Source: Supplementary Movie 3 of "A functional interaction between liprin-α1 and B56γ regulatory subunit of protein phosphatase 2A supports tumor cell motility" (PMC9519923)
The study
The authors work with MDA-MB-231 human breast cancer cells. They use siRNA to deplete B56γ or the scaffold protein liprin-α1, and test what this does to cell spreading, invasion, random migration and the protrusions (lamellipodia) of moving cells.

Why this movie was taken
It is the control of the 2D random migration assay; Movies 1 and 2 show the B56γ and liprin-α1 siRNA conditions. Cells were cotransfected with a control siRNA and GFP, then replated on fibronectin-coated wells. Green (GFP) marks transfected cells and is not a reporter of any activity; cells without green are in the same field. Single panel, green over a grey transmitted-light image, from an IncuCyte live-cell system with a 10x lens. Recorded for 5 h; 31 frames, so about 10 min apart if evenly spaced (interval not stated). No clock or scale bar is visible.

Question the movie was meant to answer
How do control cells move over 5 h, in speed, direction and lamellipodia, as a baseline for the siRNA-depleted cells?

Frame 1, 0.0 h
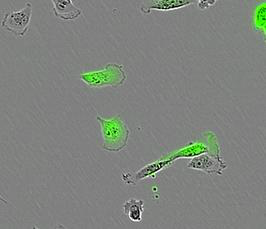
These are MDA-MB-231 cells, mesenchymal breast cancer cells that mostly crawl individually, here sparse on fibronectin. In cells of this kind, integrins grip the fibronectin, Rac and Arp2/3 drive branched actin that pushes out a flat lamellipodium, new adhesions anchor it, and myosin II pulls the body forward while rear adhesions release. Liprin-α1 is known from other work to act near the protruding edge, where it supports lamellipodium stability and adhesion turnover. B56γ directs the PP2A phosphatase to its substrates. Both are presumably intact here, so this movie sets the baseline for speed, persistence and protrusion.

Several cells have already spread and polarized. The upper isolated GFP cell has a tapered presumed rear and a broad, fan-shaped front with a ruffled margin; its GFP fades toward that margin because the lamella is thin and holds little cytoplasm. The GFP cell below it has a wide, curved edge opposite a short pointed tail, which suggests a direction of travel that one frame cannot prove. A third, elongated GFP cell touches unlabelled neighbours and ends in a dim, thin fan, so contact may affect its path. A compact, irregular-edged unlabelled cell nearby is less spread, showing that the population is not uniform.

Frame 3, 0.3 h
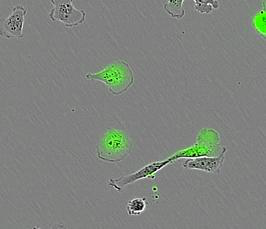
The control cells are crawling, each with its own front, and no shared direction is evident, as expected on uniform fibronectin. The upper GFP cell confirms the polarity suggested earlier: its fan advances at both steps and smooths into a broad arc as the body follows. Its rear first draws out into a thin tail, then shortens, consistent with adhesions holding under tension before myosin-driven contraction helps release them.

The lower GFP cell has retracted its pointed tail and moved away from it by roughly a third of its width. Its clearest edge has shifted around the periphery, so it is probably steering by redistributing Rac-driven actin assembly.

The third GFP cell widens its dim fan into a rounded lobe, while the elongated unlabelled neighbour extends the opposite way and their connection thins, so the pair may be separating. The compact unlabelled cell has drawn in its projections and rounded; pre-mitotic rounding, weak adhesion and dying all remain possible.

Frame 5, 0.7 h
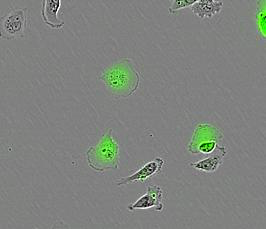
The third GFP cell and its elongated unlabelled neighbour have separated: their thinned link broke within about 10 min. The GFP cell's trailing part recoiled into a compact, thick body behind a broadening lamella, fitting release of myosin-driven tension. The neighbour then reversed. The process left from the link was drawn in and replaced by a small ruffled front, while its opposite, previously fanned end collapsed into a thin tail. Rac-driven protrusion and contractility have probably swapped ends, perhaps because loss of the link freed that end.

The compact cell has respread, first elongating with a fan-shaped lamellipodium that reaches GFP-positive fragments, then widening over or around them. Its rounding was therefore transient, which argues against death or mitotic entry; whether it takes up the fragments is unclear.

The upper GFP cell's rear catches up faster than its front advances, so the cell shortens but keeps its direction. The lower one re-forms a tapered rear opposite its advancing lobe.

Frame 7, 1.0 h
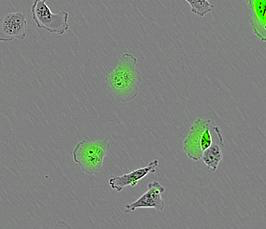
The control cells keep repolarizing, and the upper GFP cell has now lost the persistence described earlier. Its broad arc collapsed in the middle, leaving two lobes at right angles to its former path: a narrow ruffled one and a smoother, dim lamella opposite. Two Rac-driven fronts are probably competing, and its body has advanced only slightly.

The elongated unlabelled cell has reversed again. Its thin tail reopened as a forked lamellipodium and then filled out, while the opposite ruffle collapsed and became a tail. This second switch came without renewed contact, so spontaneous front–rear instability may matter more than loss of the link. GFP-positive fragments travel with it, and others with the compact cell; attachment or uptake could explain this.

The lower GFP cell is the most persistent, moving roughly half a cell width as its tail retracts. The third GFP cell's thick body swings toward its remaining unlabelled neighbour, with its lamella facing away, resembling contact inhibition, yet that neighbour extends a thin lamella alongside it.

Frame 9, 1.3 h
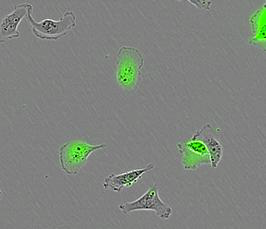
The upper GFP cell has settled the contest between its two fronts. The narrow ruffled lobe widened into a broad, thin lamella, while the dim opposite lamella withdrew and the body followed the winner. Mutual inhibition between fronts, through limited Rac activators or membrane tension, could explain this.

The lower GFP cell stays the most persistent, its nuclear region advancing about half a cell width behind a smooth curved lamellipodium. Its rear corner hardly moved and was drawn into a thin tail, so adhesions there probably release more slowly than the front advances.

The third GFP cell and its neighbour stay in contact and pivot around each other. The GFP lamella shifts along its free side while the neighbour's spreads past its body, so contact redirects protrusion without separating them.

The elongated cell now keeps its direction. The compact cell loses its former front and pulls between two opposed protrusions, making little progress.

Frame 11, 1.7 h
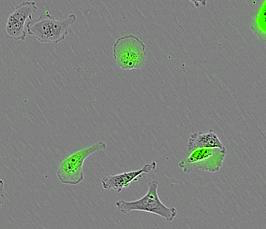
The control cells are diverging in persistence. The upper GFP cell has settled into steady crawling: its arc-shaped lamellipodium widens and advances in the same direction at both steps, while its rear moves even faster, so the elongated body becomes nearly round. Myosin-driven rear release is probably keeping up with protrusion.

The lower GFP cell is turning. Its curved side edge withdraws as protrusion shifts around the periphery, and the body follows. Its tail tip stays anchored and grows a small ruffle, suggesting that its rear can still protrude.

The third GFP cell and its neighbour pivot together by roughly a quarter turn. Each spreads a lamella along its free side, the GFP cell's into space its neighbour vacated, so contact may be biasing both cells' Rac activity into shared rotation.

The elongated cell stalls, its tail reopening into a small fan, so its steady direction was brief. The compact cell extends a third arm and barely moves, presumably because its pulls nearly balance.

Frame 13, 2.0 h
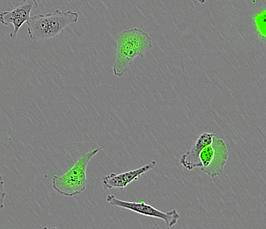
Protrusion and retraction are reshaping the control cells faster than they travel. The compact cell breaks its three-way balance: its third arm is pulled in within about 10 min, and the body becomes a taut spindle between the two remaining ends. Adhesion there probably failed under myosin-driven tension, yet two opposed fronts still hold the cell nearly in place.

The upper GFP cell's steady crawling was brief. Its front turns to one side while its rear sends out a lobe beyond its former edge, and the flank between them caves in. The nuclear region still advances, so the old front remains stronger.

The lower GFP cell commits to its turn, broadening its lamellipodium while its still-anchored tail loses its ruffle and thins. The elongated cell rebuilds a fan at one end and narrows the other, with little net movement.

The third GFP cell and its neighbour turn by about 45 degrees, their bodies shifting mostly in the second step. The GFP cell's pointed end withdraws first, then the neighbour spreads into that space, supporting coupled rotation.

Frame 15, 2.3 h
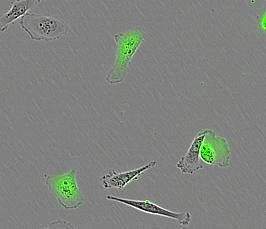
The lower GFP cell has released the tail that held it through its turn. Within about 10 min the tail recoils into a short corner, then retracts little more, while the nuclear region follows the still-advancing lamellipodium. Rear adhesions probably failed under myosin-driven tension, letting stored stretch pull the rear in.

The compact cell's tug-of-war is tipping, at least for now. Its far ruffled end first advances; the opposite end then loses its ruffle and thins to a still-anchored point as the body shifts forward. One Rac-driven front may be gaining over the other.

In the upper GFP cell, the former rear lobe extends and broadens while the old front shrinks and the nuclear region stalls, so the earlier front no longer looks dominant. The paired cells keep turning in the same sense and at about the same pace, by roughly 45 to 60 degrees: the neighbour spreads away along its free end, and the GFP cell pushes a thin lobe past its opposite end. The elongated cell ruffles without travelling.

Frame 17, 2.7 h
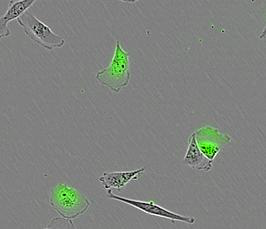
The upper GFP cell has completed the reversal begun by its rear lobe. Its old broad front first narrows, leaving a bent spindle with a small ruffle at that end, then collapses into a sharp tail as the lobe spreads into a broad lamella and the nuclear region follows. Protrusion and contractility have probably exchanged ends, with the old front becoming the contractile rear.

The compact cell's polarization does not last: its anchored point regrows a small ruffle before the far fan collapses, again leaving a thin spindle that shifts only slightly. The elongated cell shortens, mainly by tail retraction, and now lies very close to the spindle's tip.

The lower GFP cell pulls in its rear corners and rounds up behind a widening lamellipodium, keeping its new course. The paired cells continue rotating in the same sense, by about 40 to 55 degrees: the GFP lamella swings around while the neighbour spreads beneath the retracting GFP flank, further supporting coupled movement.

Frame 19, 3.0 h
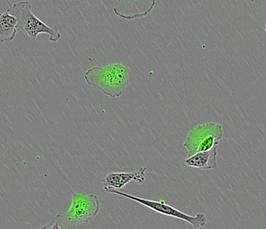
Protrusion now moves away from cell contacts in several control cells, resembling contact inhibition of locomotion. The elongated cell's ruffled front first spreads to meet the tip of the spindle-shaped compact cell; within the next 10 min that front collapses and the opposite tail opens into a branched ruffle. The spindle meanwhile regrows a fan at its far end and shifts its body that way, stretching because the contacting tip stays anchored. Contact may suppress Rac locally, though both cells have switched ends without it.

The lower GFP cell also turns, its lamellipodium swinging away from an unlabelled cell below while its rear draws out beside that cell's process.

The upper GFP cell's sharp tail shortens, then is fully retracted, and the rear rounds up as its front steers to one side, so the reversal is complete. The paired cells rotate nearly 60 degrees further in the same sense, mostly in the first step, each lamella wrapping around a free side.

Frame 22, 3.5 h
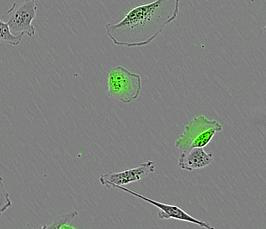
The upper GFP cell has reversed again, so the reversal called complete at 3.0 h was only temporary. A ruffled lobe extends from its rear flank and broadens into a lamella while the old front persists for about 20 min; that front is then withdrawn and the body rounds up. The new front probably has to establish Rac-driven protrusion before contractility clears the old one.

The lower GFP cell collapses its lamellipodium within about 10 min into a thick crescent, then moves toward the unlabelled cell it seemed to be avoiding, which weakens the contact-inhibition reading. The spindle, too, loses its far fan and sprouts a small lobe beside its body, while the elongated cell regrows a fan at their contact.

The paired cells stall: the neighbour swaps its lamella for ruffles on the opposite side, and their contact shortens. By contrast, a large, dimly GFP-positive cell advances steadily behind one smooth arc, its nuclear region following.

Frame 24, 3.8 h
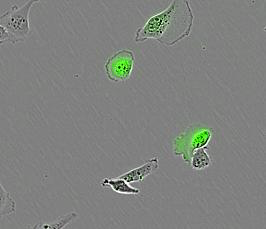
The spindle-shaped compact cell abruptly loses its hold at one end. It stays stretched for the first 10 min, then its distant end releases and the whole body recoils by nearly two ordinary cell widths, within 10 min, to the still-anchored tip beside the elongated cell. Such a jump is far faster than its earlier crawling and fits sudden adhesion failure with stored myosin-driven tension; the small side lobe never became a front. The failure may simply end the tug-of-war, or the cell may be entering mitosis, when focal adhesions are known to be dismantled so that cells can round (PMC9106588).

The large, dim GFP cell loses its single arc. The middle caves in, leaving a narrow lobe and a broad side lamella; the lobe then shrinks into a rear corner while the other lamella advances, followed by the nuclear region. As that lobe came close to the upper GFP cell, the latter swung its front around its periphery and ended up facing away. Contact repulsion is possible, but touching is not resolved and this cell often turns alone.

The paired cells resume turning: the neighbour rounds up and shifts aside, and the GFP lamella withdraws from its far side and spreads into the vacated space. The lower GFP cell's signal disappears at the field's edge, so it has probably crawled out of view.

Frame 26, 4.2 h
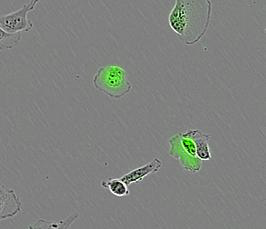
The compact cell keeps contracting after its recoil and is now nearly spherical, probably in mitosis. Its remaining points shorten over both steps, and its thickened, bright-rimmed body still holds on by a small stub beside the elongated cell. About 10 min after the recoil, alternating dark and bright bands cross the body roughly at right angles to its long axis, and blurred bands remain in the rounder cell. Chromosomes lined up on a metaphase plate would look like this, although no DNA marker confirms it. The earlier rounding of this cell showed no such bands and reversed.

The large, dim GFP cell regains one front. It first pulls in its rear corner, then its lamellipodium advances as a smooth arc with the thick nuclear region close behind, so protrusion and rear release are probably coupled again.

The upper GFP cell briefly stretches between an arm reaching toward where the large cell had been and an opposite lamella. Its flank caves in; within 10 min the arm retracts and the body follows the lamella, again one front winning.

The paired cells turn nearly a quarter turn, each spreading into the side the other vacates. The elongated cell barely moves.

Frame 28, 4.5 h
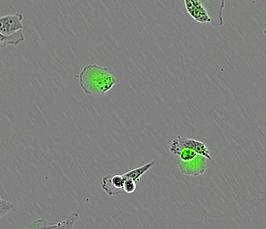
The compact cell has most likely divided, which makes its recoil and rounding best read as mitotic. Within about 10 min the single sphere gives way to two smaller, similar-sized, bright-rimmed bodies, apparently still joined by a narrow bridge, fitting an actomyosin ring pinching it in two. They separate roughly across the earlier plate-like band. Chromosomes are unlabelled, so fragmentation is not strictly excluded, but the even sizes and the order of events favour division. Both bodies are still round 10 min later.

The elongated cell appears to reverse again: its free fan shrinks to a knob, then a sharp tail, while a ruffled lamella opens beyond the rounded bodies. That lamella could instead be a daughter respreading.

The upper GFP cell first stretches, then its broad lamella advances as the opposite lobe contracts into a pointed rear. The large, dim cell moves partly out of view after retracting a brief trailing projection. In the pair, the GFP lamella withdraws before the neighbour spreads into that side, continuing their rotation.

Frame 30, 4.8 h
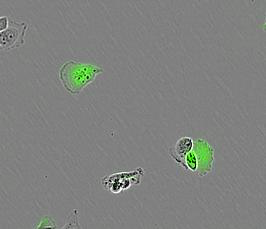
The upper GFP cell now crawls persistently. Its arc-shaped lamellipodium advances steadily, by over half a cell width in total, and the nuclear region follows. The rear lags and draws out into a short tail beside a flank that caves in, then straightens, so rear adhesions probably release slightly more slowly than Rac-driven actin assembly extends the front.

The two presumed daughters stay round for about 10 min, then become lower and more irregular, with weaker bright rims. This fits early post-mitotic respreading and favours division, though fragmentation is still possible. The elongated cell pulls its sharp tail in within the first step, then reopens a small ruffle there, so its reversal again fails to commit.

The paired cells turn nearly another quarter: the GFP lamella sweeps around its free side while the neighbour thickens into a rounded body but keeps a thin lamella, which argues against full mitotic rounding. GFP signal grows back in at the lower margin, so the lower GFP cell may be returning.

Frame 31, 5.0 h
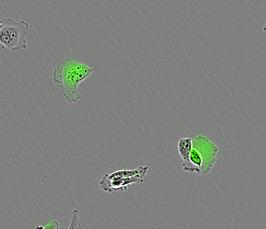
The presumed daughters are respreading, though unequally. Within about 10 min one rounded body flattens into a low strip along the elongated cell, while the other lengthens but stays thicker, with a bright rim on its outer side; small ruffles appear along their free edge. Recovery of adhesion and spreading after rounding further favours division over fragmentation, although the boundaries between these cells are not resolved.

The upper GFP cell's nuclear region keeps advancing, and its pointed rear follows, but its smooth arc breaks up. A ragged front persists while a lobe pushes out to one side and the flank behind it caves in. Two Rac-driven protrusions are probably competing again, so its persistence may be ending.

In the pair, the neighbour loses its rounded shape and flattens, which makes mitotic rounding unlikely. Its lamella swings beneath the GFP cell's body as the GFP lamella shifts the same way around, continuing their rotation.

As a baseline, these control cells readily form broad lamellipodia but often switch fronts, so much of their motion is turning and reversal rather than sustained travel.

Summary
MDA-MB-231 cells crawl by extending thin, probably Rac/Arp2/3-driven lamellipodia over fibronectin while myosin pulls the body forward and rear adhesions release. All the cells changed shape continually, but few held one front for long. The lower GFP cell was the most persistent early on, travelling about two cell widths by 2.7 h, turning on the way and dragging a tail that recoiled by 2.2 h. Its signal left the field by 3.7 h. The upper GFP cell advanced, lost its front at 1.0 h, and reversed by 2.7 h and again by 3.5 h, before crawling away steadily from 4.5 h. The third GFP cell broke from one neighbour by 0.5 h, then circled another almost in place. The compact unlabelled cell sat in a tug-of-war, recoiled at 3.8 h, showed a plate-like band at 4.0 h, rounded at 4.2 h and very probably divided by 4.3 h. Its presumed daughters were respreading by 5.0 h, although no DNA marker confirms the division.

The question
The movie answers this partly. Control cells readily build broad, smooth or ruffled lamellipodia, move without a common direction, and often turn or reverse. The upper GFP cell shows this best: its broad front lies on different sides at 0.0, 1.3 and 2.7 h, and by 5.0 h its net displacement is less than one cell length although its GFP outline's centre followed a path of nearly five lengths (net over path about 0.13). The lower GFP cell shows that more sustained travel is possible (about 0.76 from 0.0 to 2.7 h, a shorter window). Absolute speed cannot be given without a scale bar and confirmed interval. Three main GFP cells, one paired and one leaving, are too few for a population baseline, and no effect of B56γ or liprin-α1 can be inferred without the depleted cells.

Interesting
The third GFP cell and its neighbour rotated around each other from about 0.7 to 5.0 h, always in the same sense, by roughly one and a half turns, nearly stopping between 3.0 and 3.7 h. Each spread into space the other vacated, so contact may bias both cells' polarity. Other imaging of this cell line reports cells that "dance" around neighbours and swap places (PMC4049640). I am confident of the rotation, not the mechanism. Rac biosensors, and pairs confined on fibronectin islands with junctions blocked, would test it.

In the upper GFP cell, a new front sometimes coexisted with the old one before replacing it (1.0 to 1.3 h, 3.2 to 3.5 h). Fronts may compete through membrane tension, which limits secondary fronts in neutrophils (PMC4900667), or through limited actin regulators. I am fairly confident of the overlap. Faster imaging of actin and liprin-α1, plus local Rac photoactivation, could show what decides the winner.

GFP-positive fragments, one at the elongated cell's edge and others on the substrate at 0.0 h, later travelled with unlabelled cells. On the compact cell one stood outside the outline from 1.8 to about 3.3 h and its signal was gone at 3.5 h, which favours surface sticking. On the elongated cell the signal dimmed and spread into several puncta, so uptake is possible there. Confocal imaging with a membrane dye, a lysosome marker and extracellular quenching would separate them.

